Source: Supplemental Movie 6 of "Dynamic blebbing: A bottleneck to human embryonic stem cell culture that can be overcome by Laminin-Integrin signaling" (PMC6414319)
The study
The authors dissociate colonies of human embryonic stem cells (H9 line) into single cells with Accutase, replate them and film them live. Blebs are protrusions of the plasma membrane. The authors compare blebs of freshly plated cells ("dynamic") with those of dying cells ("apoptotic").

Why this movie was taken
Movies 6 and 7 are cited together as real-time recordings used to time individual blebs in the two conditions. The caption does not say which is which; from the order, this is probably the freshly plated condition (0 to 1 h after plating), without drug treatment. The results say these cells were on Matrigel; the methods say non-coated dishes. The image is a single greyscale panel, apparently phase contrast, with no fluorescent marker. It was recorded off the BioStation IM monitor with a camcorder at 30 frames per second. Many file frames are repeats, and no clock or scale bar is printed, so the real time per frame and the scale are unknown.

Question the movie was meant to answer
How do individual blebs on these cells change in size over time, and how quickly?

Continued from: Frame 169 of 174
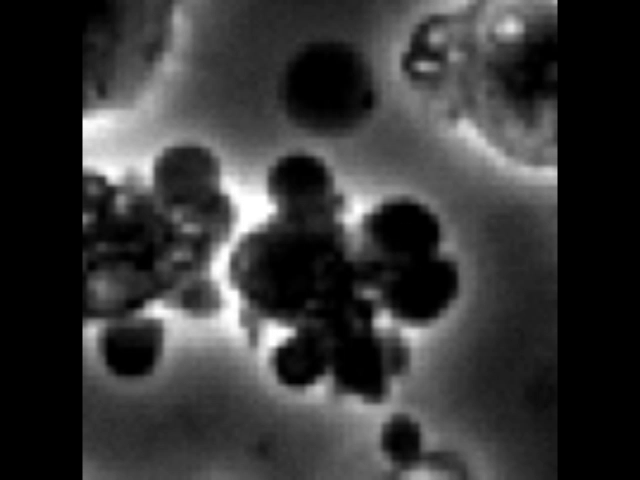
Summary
These dissociated human embryonic stem cells behave as contractile, pressurised bodies. In other work, dissociation activates ROCK [PMC10787008], which over-activates myosin [PMC9687832], and cytosol is squeezed through weak points in the cortex until rebuilt actin draws the membrane back. The images fit that cycle, although no molecule was labelled.

Times are file frames only, because real time is unknown. The file holds 29 different images, one every six frames. In frame 1 both main cells already carry smooth lobes around granular bodies. By frame 37 the central cell has filled two large basal lobes. It divides deeply by frame 61, regathers at frame 67 and again by frame 79, then becomes lobed again by frame 91. It draws out passing tails at frames 121 and 133, turns loose and pale at frame 157, is dark again at frame 163 and carries large lobes on its flank by frame 169. The neighbour replaces top, far-side and basal lobes throughout, turns pale at frame 163 and recovers a dark body by frame 169. Blebbing never visibly subsides. In the companion Movie 7, by contrast, a cell breaks into rounded lobes that become nearly static toward the end. Repeated recovery argues against lysis of these cells but does not prove viability.

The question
The movie answers this only partly. Blebs range from small or absent to a large fraction of the body, then shrink or vanish as others open. The neighbour's far-side lobe fills at frame 37, is larger at frame 43 and is gone at frame 49; its underside lobe at frame 79 is lost by frame 85. Most large lobes are present in only one image. Across the pair, successive images are hardly more alike (mean correlation 0.29) than images ten updates apart (0.22), whereas the quieter upper-right cell stays alike (0.75). The update interval is therefore probably about as long as a typical bleb's life or longer. Published blebs expand for about 10-30 s and retract over 1-2 min [PMC4632591], and the companion Movies 1 and 2 carry clocks showing one image per minute, but this movie's own interval is not printed. Between frames 115 and 133 some lobes seem to fill at once and fade in steps. Travel or replacement could give the same appearance, so faster expansion than retraction is not established here, and no speed in seconds or micrometres can be given.

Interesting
1. The central cell repeatedly refills its base (frames 37, 55, 79, 151 and 163). This could mark a persistently weak cortex or local contact with the dish. Confidence is moderate for the recurrence and low for the cause. Imaging F-actin, myosin II and a membrane marker in three dimensions, at intervals of a second or two, would test whether the cortex there is thin.

2. Both bodies alternate between loose, pale and compact, dark states (central cell, frames 151 to 163; neighbour, frames 163 to 169). This could reflect cycles of whole-cell contraction that also set bleb size. A free round body stays dark and keeps its size meanwhile, so a general focus shift is unlikely. Confidence is low to moderate, because cell thickness also affects contrast. Volume imaging with a RhoA activity reporter, with and without blebbistatin, would test it.

3. From about frame 49 the large upper-right cell changes mainly at its granular edge while the pair remodels vigorously. It may have lower contractility, better adhesion or a different viability state. Confidence is high for the difference and low for its cause. Adhesion and phospho-myosin staining with a live caspase reporter, followed by tracking of each cell's fate, would separate these.

